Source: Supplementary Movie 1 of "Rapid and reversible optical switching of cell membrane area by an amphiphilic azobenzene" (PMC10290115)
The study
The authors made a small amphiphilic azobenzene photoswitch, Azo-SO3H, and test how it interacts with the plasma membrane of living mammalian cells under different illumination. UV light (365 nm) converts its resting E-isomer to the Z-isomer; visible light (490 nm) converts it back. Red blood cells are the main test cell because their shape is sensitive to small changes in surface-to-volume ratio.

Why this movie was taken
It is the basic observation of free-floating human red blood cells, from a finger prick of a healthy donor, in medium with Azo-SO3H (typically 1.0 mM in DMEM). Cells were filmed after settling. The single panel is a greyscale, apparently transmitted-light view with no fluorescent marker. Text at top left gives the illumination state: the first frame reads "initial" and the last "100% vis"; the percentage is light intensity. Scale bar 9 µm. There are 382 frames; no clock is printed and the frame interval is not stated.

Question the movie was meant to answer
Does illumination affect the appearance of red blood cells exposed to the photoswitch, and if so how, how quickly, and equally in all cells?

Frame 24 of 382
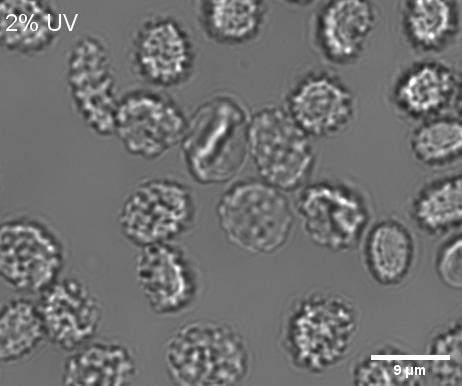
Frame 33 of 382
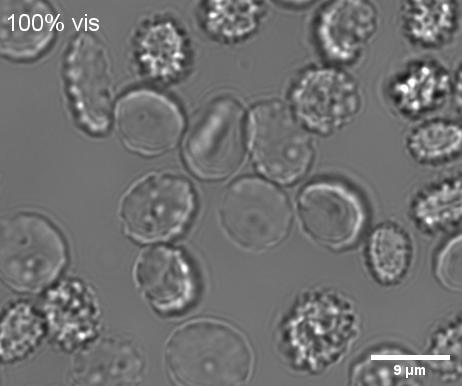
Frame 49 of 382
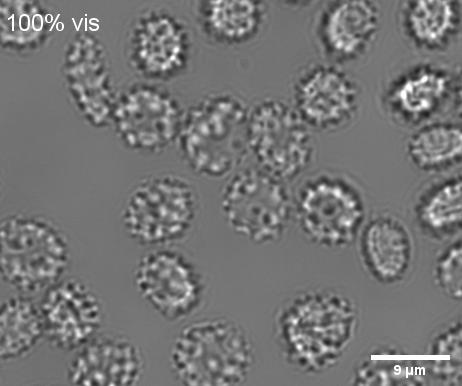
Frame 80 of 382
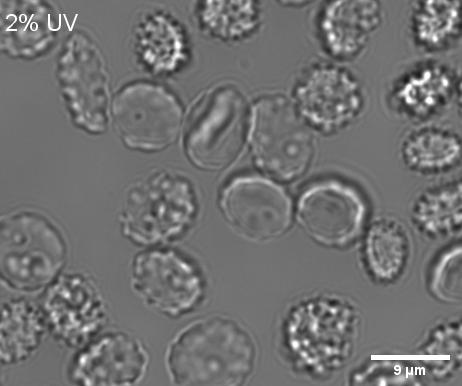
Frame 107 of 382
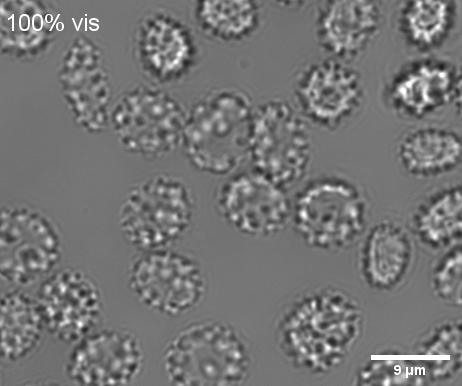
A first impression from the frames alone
A minority respond with the apparent opposite sign: rougher or spikier under UV, finer and smoother-rimmed under visible light. Seen: the small ovals never flatten. The upper oval has coarser rim bumps in several UV periods (88-98, 294-305, 349-358) and a smoother outline in visible light (251-273, 371). The lower oval becomes smooth-rimmed as neighbours crenate. The compact top cell looks spikier and darker under UV (33, 98, 164) than in visible light (1, 120). Inference: all cells may move the same way along one echinocyte series, but these start so far along it that less outer-leaflet area means fewer, larger spicules. One molecular change could then give visually opposite responses, and a simple smooth/crenated score would call these cells unresponsive.

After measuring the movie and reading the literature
Some red cells get rougher as neighbours smooth
In one field of photoswitch-treated red blood cells, three of the eight tracked cells that never flattened looked rougher rather than smoother under ultraviolet light, possibly because their fine spikes became coarser bumps or folds.

The tests that would settle this, 3D imaging and dose or tonicity titration of a single cell, cannot be run on these files. What follows is from one field.

Most cells lose their spikes under UV and regain them in visible light. The first reader proposed that three compact cells do the opposite. I compared six UV plateaus with the neighbouring visible plateaus. LED background steps show that printed labels run 8-14 frames ahead of the light, so the reader grouped frames correctly.

One of the three named cells is confirmed. The compact top cell gains contrast (+26%), coarsens (+11%) and roughens at the rim (+24%), with fewer rim bumps, in all six cycles. Across eight tracked non-flattening cells, three gain contrast in all cycles, two of them whatever disc is used. The two small ovals are not confirmed: the upper one's rim contrast is lower under UV, and the lower one's rim contrast is unchanged. Interior contrast in both drifts up 3-4%, and for the upper oval one null test gives p=0.036, but with weak correlation and a best lag of 35 frames; small effects remain possible. Flattening cells lose 45-89% of pixel SD by the same measure.

The single-series idea is only partly supported. Texture coarsens with light in four of eight cells, including a large spiculated cell whose contrast mostly falls. That is what a contrast maximum at an intermediate stage would give. Against it, the other four show no reliable interior lock, two flattening cells do not coarsen, flattening cells show no contrast peak at UV onset, and the large cell's apparent sign change depends on one cycle and the disc size. Stage, leaflet area and cause were not measured.

Tilt or pushing is the main rival: the top cell touches a swelling neighbour and its contrast gain is mainly on one side, with no fall in dark-spot density. The upper-right cell becomes folded, so fewer, larger spicules is not the whole description. A focus or lamp change is unlikely.

The paper reports that some cells do not switch, links this to surface-to-volume ratio and counts them. Its pixel-SD plot pools cells, and its own example non-switcher shows no evident inversion. Supplementary Fig. 9 was read as text only. Stage definitions and smoother high-dose sphero-echinocytes are established. What is left is a modest new case of known staging and a caution about the score. No other opened movie could test it.

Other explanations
1. Tilt, lift or pushing by swelling neighbours: about 25% as main cause for C; not excluded for I or F. For: C touches R1 as it flattens and its bright band is one-sided. Against: rim bumps/um fall in 6/6, spacing rises in top and bottom parts. No z data.
2. A different end shape (ridged or folded cell) rather than fewer spicules: about 30% for I, overlapping the best reading; seen by eye in a check.
3. Global focus or lamp change: <5%. Cells in the same field do not all follow; background moves only 3-4 grey levels.
4. Truly opposite molecular response in a subset: about 5%. Spacing moves the same way in all 4 clearly locked cells, but molecules were not measured.
5. Choice of frames, as the account of the oval claim: about 75%; small real effects remain possible.

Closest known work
Nearest opened: PMC10290115 (source). Same movie, non-switching minority and surface-to-volume reason. Left as new: in 3 of 8 tracked non-flattening cells contrast rises under UV, and in 4 of 8 texture coarsens.
PMC10288613 (opened, passages): ibuprofen on single cells in 3D; higher dose gives sphero-echinocytes with less pronounced spicules; low-dose changes reverse. Same stage logic; drug dose, not light; no inverse-contrast minority in the passages read.
PMC6474605 (opened, passages): stage definitions (rounded spicules in II; sharper, more numerous, 30-50, in III; small sharp projections in IV) and reversibility; a model, no light.
PMC8906515 (opened for keywords only, nothing useful). PMC1301974 (spicule spacing theory) could not be opened.

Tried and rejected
Whole-field areas: unreliable for touching or flat cells. Rim tracing cuts inside late C and D, so C's late rim numbers and D's area are less sure. Dark-spot density in C: no fall. Contrast peak in flattening cells: none consistent at UV onset; R5 overshoots at vis onset by 1-8 units, 6/6. Coarsening in R1 and R5: absent. E interior and G: no lock. D sign change: depends on disc size. Automatic tracks for A, E, I and K were wrong; A, E and I were replaced by hand keyframes, K dropped. About ten metrics on few cells, no formal correction; the time-shift null is weak because the light is nearly periodic. An earlier draft wrongly said neither oval had a null p below 0.12; A's contrast null is 0.036 and is now reported.

